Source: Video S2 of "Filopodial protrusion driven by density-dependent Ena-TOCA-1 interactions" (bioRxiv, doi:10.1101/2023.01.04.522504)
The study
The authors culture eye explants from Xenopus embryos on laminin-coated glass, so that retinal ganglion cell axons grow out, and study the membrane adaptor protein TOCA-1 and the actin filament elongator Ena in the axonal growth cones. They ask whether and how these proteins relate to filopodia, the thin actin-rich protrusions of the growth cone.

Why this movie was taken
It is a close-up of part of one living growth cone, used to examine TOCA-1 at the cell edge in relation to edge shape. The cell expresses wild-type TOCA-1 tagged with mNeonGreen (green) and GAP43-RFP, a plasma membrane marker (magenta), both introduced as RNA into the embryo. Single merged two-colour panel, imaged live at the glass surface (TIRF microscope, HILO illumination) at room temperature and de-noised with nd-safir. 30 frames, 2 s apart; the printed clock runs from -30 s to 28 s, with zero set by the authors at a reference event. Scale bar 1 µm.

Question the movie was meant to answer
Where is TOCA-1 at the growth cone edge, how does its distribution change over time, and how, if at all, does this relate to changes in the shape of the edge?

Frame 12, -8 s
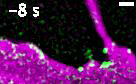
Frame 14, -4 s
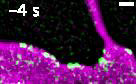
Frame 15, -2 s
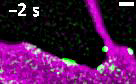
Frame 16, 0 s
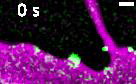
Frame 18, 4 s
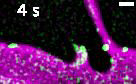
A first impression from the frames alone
A shoulder and its TOCA-1 seem to travel along the edge as a lateral wave, and a slower second one starts late. Seen: from -10 to -4 s the TOCA-1 patch and the swollen shoulder shift together toward the bay, leaving a flatter slope behind. From 20 to 28 s a new TOCA-rich bump appears on the same slope, and its crest and bay-facing side move the same way more slowly as it broadens. Known: F-BAR proteins such as FBP17 take part in cortical waves with Cdc42 and actin in other cells. Inference: the initiating cluster may be an arriving wave of recruitment rather than a drifting particle, and the knob may form where it meets the other pool. The movie ends before the second bump reaches the recess.

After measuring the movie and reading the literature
A TOCA-1-marked bulge runs along the cell edge
In one growth cone, one small outward bulge carrying the membrane adaptor TOCA-1 ran about 4 micrometres sideways along the cell edge at 0.3 micrometres per second and arrived where a filopodium then formed; a second, slower bulge left its brightest TOCA-1 behind.

Limits first. This is one cell, one complete travelling bulge and one filopodium. Whether TOCA-1 exchanges or drifts, and whether it drives the edge, cannot be tested: there is no FRAP, actin or Cdc42 signal.

The first reader's main observation stands. A small outward bulge travels along the far slope toward the bay. The edge-velocity kymograph shows one ridge from the left border at -17 s to the bay at -3 s, at 0.301 um/s with R2 0.997; shuffled rows never matched it in 60 trials at each of 6 settings. On the upper slope the edge rises 0.25-0.43 um and falls back; nearer the bay it stays partly up. TOCA-1, fitted apart from the edge, moves at 0.32 um/s, at or just behind the front, while the membrane marker is not raised. Its margin over the null is narrow (80.8 against 77.5), and its last point is where two pools merge.

The second bulge begins near 11 s and advances at 0.148 um/s, but it doubles in width and its brightest TOCA-1 does not move; only dimmer TOCA-1 spreads beneath it. A widening lobe explains it as well as a wave, so TOCA-1 travels with the edge in 1 of 2 events.

When wave 1 reaches x about 65 at -2 s, a second pool arrives from the other side; the knob forms at 0 s and the filopodium leans on in the wave's direction. The authors show this moment as two puncta that move laterally and coalesce without measuring the bulge. Their drifting cluster stays a strong rival: TOCA-1 is already at the left border at -16 s, and the moving patch roughly keeps its content. TOCA-1 left behind, and a patch that spreads and re-forms, lean slightly toward local recruitment.

Edge sweeps also occur in the other movies, mixed with sliding filopodia. TOCA-1 lies near the front in 4 of 5 distinct sweeps in wild-type S1, and is raised in 2 of 6 in SH3-mutant S3, without a null for either. So sweeps do not need visible enrichment of the tagged protein; endogenous TOCA-1 remains, so a role is not excluded.

Lateral membrane waves and F-BAR waves are known; FBP17/CIP4 waves are faster and ventral. What is left as new is the measured bulge with TOCA-1 at a growth cone edge and its arrival at a filopodium site, once. Deciding tests: contour kymographs of many initiations at sub-second intervals, an actin label, and FRAP of the moving patch.

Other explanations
(1) A TOCA-1 cluster drifts in the membrane and pushes the edge as it passes (the authors' lateral movement and coalescence): 35%. For: compact patch at -6 s; content roughly kept. Also for: a separate TOCA-1 spot lies at the left border (x=0) at -16 s, when the front is at x=5, so I cannot say that the bulge moved before TOCA-1 did. Against: the patch spreads at -8 and -4 s; some TOCA-1 stays at x about 17. (2) An actin rib or embedded filopodium swings sideways: 12%. For: the filopodium sweeps the same way afterwards; sliding filopodia occur in S3. Against: no shaft seen at the shoulder; actin not imaged. (3) Stage drift, splice or denoising: under 3%. The interior-flow test was uninformative (peak/sd 3.7), so flow is excluded only by the opposite motion of the second pool and the steady neighbour. (4) Chance alignment of flickers: under 3% for the edge, less surely for TOCA-1 (narrow margin). (5) Wave 2 is a lobe widening from a fixed source, 55%: brightest TOCA-1 stays, width doubles.

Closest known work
Nearest opened: PMC11006392, journal version of this study (passages read): same lateral movement and coalescence (14 of 26), site TOCA-1 peaks about 10 s before emergence; left as new: the moving edge bulge, its speed, and its arrival at the second pool. PMC5762918 (passages read): FBP17/CIP4 travelling waves with membrane shape in immune cells; same family, but about 1 um/s and ventral cortex only, not the edge; needs FBP17+CIP4; deleting SH3 abolishes the protein wave. PMC3080874 (passages read): experiment and theory of membrane waves from curved actin activators; a concave activator is nearly in antiphase with height, unlike a patch at the rising front; cites Dobereiner 2006, lateral membrane waves as a universal pattern of motile cells (not opened). PMC6549137 (passages read): CIP4 at tips of veils and filopodia in neurons; no lateral wave found. Abstract only: PMC5651867, myosin X clusters move laterally at the edge before filopodia; PMC3305346, curvature waves along amoebae, about 35 um/min.

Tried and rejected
Not run: a TOCA-1 line null on the same speed grid with the second pool masked, a random-position null for TOCA-1 contrast in S1/S3, and a count of sweeps before other initiations; the call budget was nearly spent when they were named. Withdrawn from my first version: that the bulge moved before TOCA-1, because a spot sits at the left border at -16 s; and 7 of 7 S1 events, because three windows are one sweep. Single-frame TOCA-1 peaks jump between spots. TOCA-1/edge lag not claimed: 0 to 4 px depending on band and mask. Interior cross-correlation too weak. S4 not used as evidence: filopodia slide through the contour and the mask fails in places. S1 events were chosen by edge velocity, several at the slowest speed searched, and TOCA-1 was read from a contour with stronger smoothing than the one used to find them. One S1 sweep has its TOCA-1 peak 22 px ahead (contrast 1.14). S3 has a green gradient. S1 correlation 0.30 at zero lag has no null.

